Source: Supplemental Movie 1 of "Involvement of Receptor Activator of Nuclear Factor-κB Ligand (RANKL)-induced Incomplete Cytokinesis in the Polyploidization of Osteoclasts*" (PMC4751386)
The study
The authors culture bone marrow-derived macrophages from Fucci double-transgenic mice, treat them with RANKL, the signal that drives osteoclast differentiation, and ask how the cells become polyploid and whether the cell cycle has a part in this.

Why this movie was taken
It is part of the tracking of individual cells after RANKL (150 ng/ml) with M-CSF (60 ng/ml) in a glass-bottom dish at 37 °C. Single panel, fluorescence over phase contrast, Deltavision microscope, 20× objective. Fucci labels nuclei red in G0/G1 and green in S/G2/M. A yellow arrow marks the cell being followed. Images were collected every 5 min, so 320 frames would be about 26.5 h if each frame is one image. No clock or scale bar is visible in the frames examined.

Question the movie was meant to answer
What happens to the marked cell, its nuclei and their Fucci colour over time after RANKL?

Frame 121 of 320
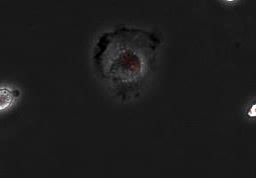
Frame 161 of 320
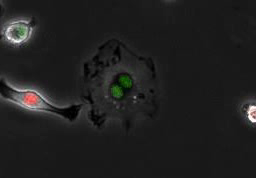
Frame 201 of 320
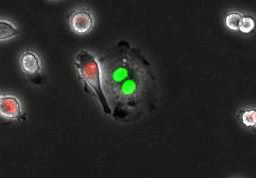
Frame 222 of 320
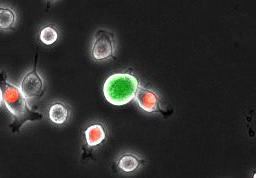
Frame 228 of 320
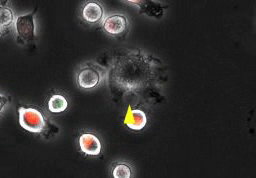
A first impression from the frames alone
The paired nuclei seem to turn in one direction for hours before the second mitosis. The notes do not mention this. The line joining the two nuclei turns the same way in almost every sampled frame. By eye it is nearly level at 146 and 155, oblique at 161-165, close to upright at 174-183, past upright at 192, and tilted the other way at 201-210. This is roughly 120 degrees over about 5 h, more if 137 is included, and the nuclei stay adjacent. The ruffles meanwhile move around the margin without an obvious matching order. Nuclear rotation driven by dynein and microtubules is known in other cells. A steady turn of two coupled nuclei would suggest that both are held by one microtubule centre, perhaps clustered centrosomes. That would help explain why they enter mitosis together and might share one spindle. A similar turn may recur at 310-320, but only weakly.

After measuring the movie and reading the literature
Paired nuclei turn half a circle before mitosis
In one flat macrophage left with two nuclei by a failed division, the pair turned by about 190 degrees, mostly the same way, over roughly 10 hours before the cell divided again; what turned it is untested.

Missing tests first: nothing in these files images microtubules, centrosomes, actin or dynein, there is no inhibitor or control movie, and my attempt to follow the cytoplasm failed. The cause is therefore untested. The turn itself was seen in one cell, in one of its two binucleate cycles.

The marked macrophage fails cytokinesis near frame 64 and spreads into a flat, nearly stationary disc with two touching nuclei. Once the red label resolves them, the nuclei stay side by side and the line joining them turns. Two estimators agree apart from a few frames where the fit lost a nucleus. The axis goes from about -45 degrees at frames 129-137 to about +149 at 213-214: 190 degrees, counterclockwise in the image, ending just before the cell rounds for mitosis. It is not smooth: 32 of 85 single steps go back, there are pauses, and it reverses by about 25 degrees near 177-183. Yet 10-frame means advance every time, and a memoryless random walk of the same step size rarely goes as far. Polar matching of the fluorescence gives 198 degrees, loosely.

The clock needs correcting. Stamped panels of Fig. 4A give 7.5 minutes per movie frame, and frame differences fit every third image dropped. The turn lasts about 10.6 h, at about 18 degrees per hour.

Does the cell turn too? Where the outline could be segmented, in 40 of 86 frames, its axis was not aligned with the nuclear axis. Granules and margin changed too fast to track, so co-rotation of the cytoplasm is neither shown nor excluded.

Comparison cases weaken any special claim. A red binucleate cell in Movie 4 turns about 114 degrees the other way, about as consistently (r = -0.95), apparently with its shape. After the second failed division the marked cell's pair stays near level for about 25 frames by eye, in a crowded field. There is no basis for a fixed handedness or for a rule about binucleate cells.

Hours-long nuclear rotation in isolated, round, non-migrating Caco-2 cells is already published and attributed to actomyosin. It is an equally good lead on mechanism as the proposed shared microtubule centre. Touching nuclei could also be carried by any flow.

The source paper prints the turn without comment in Fig. 4A, 31.5-43.17 h, and a term search found no discussion. I did not open Figs 5A and 6E, which show other binucleate cells. Eight searches found no report in binucleate macrophages, but older literature was not reachable. I judge it real, unremarked, and one new example of a known behaviour.

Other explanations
1. Undirected but persistent wandering that happened to go one way (about 27%). For: plateaus and reversal, one cell chosen after the fact, opposite turn in Movie 4, no large turn in the next cycle. Against: block signs, r = 0.975, memoryless null at or below about 0.1% for net turn; a walk with long memory is not excluded.
2. The axis follows turning or elongation of the cell body (about 15%). Against: outline and nuclear axes not aligned (R = 0.26 in 40 usable frames, 0.18 in 25 elongated ones), ruffles move without order; outline failed in 46 of 86 frames, so moderate evidence. For: in Movie 4 the axis looks aligned with the cell's long axis by eye (only 5 outline frames usable, R = 0.63).
3. One shared microtubule centre with clustered centrosomes turned by dynein, also explaining synchronous mitosis (first reader). About 10%, as one possible cause inside the best explanation. Untested: no microtubule, centrosome or dynein data. Nuclei in one cytoplasm commonly share cell-cycle timing without it (established knowledge).
4. Artefact: dish rotation, identity swap, duplicated frames (<3%). No near-duplicate frames, no large axis jumps, same turn in the published panels.

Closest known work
Nearest opened paper: PMC12387757 (passages). Singly isolated, circularly spread, non-migrating Caco-2 cells rotate the nucleus for hours with the cytoplasm, always clockwise from above, through actin and myosin II; it cites nuclear rotation in HFF, melanophores and MDCK. Same: flat round isolated cell, hours-long one-way nuclear turning. Differs: epithelial, nuclear texture tracked, fixed handedness, cytoplasmic flow shown, drugs used. Left as new: one example in a RANKL-treated mouse macrophage with two nuclei turning as a pair, cause unknown, camera handedness unknown.
PMC4751386 (source; passages and Fig. 4 opened): same cell, turn visible but not described.
PMC2669054 (not opened): live video of multinucleate tumour cells; abstract opening does not mention rotation.
Eight searches gave no report of rotation in binucleate macrophages or preosteoclasts. Older work on rotation in 3T3 cells, possibly including binucleate ones, is recalled only and untested; it may be the closest precedent.

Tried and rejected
Two-Gaussian fit alone: lost a nucleus at 171, 172, 174 and after 215; replaced by the moment estimate. Rotation before frame 129: red too weak. Polar matching of phase texture: follows the nuclei in fluorescence (step correlation 0.93) but is uninformative for cytoplasm and margin. Outline axis: usable in 40 of 86 frames. Automatic axis in the second binucleate cycle (254-280): contaminated by neighbouring red cells, eye readings only. Frames 310-320 not measured (pair at image edge). Spin of each nucleus about itself: too coarse at 256 x 178 px. Movie 4 right-edge red pair: in view only about 159-172. Movie 4 outline alignment: only 5 usable frames.

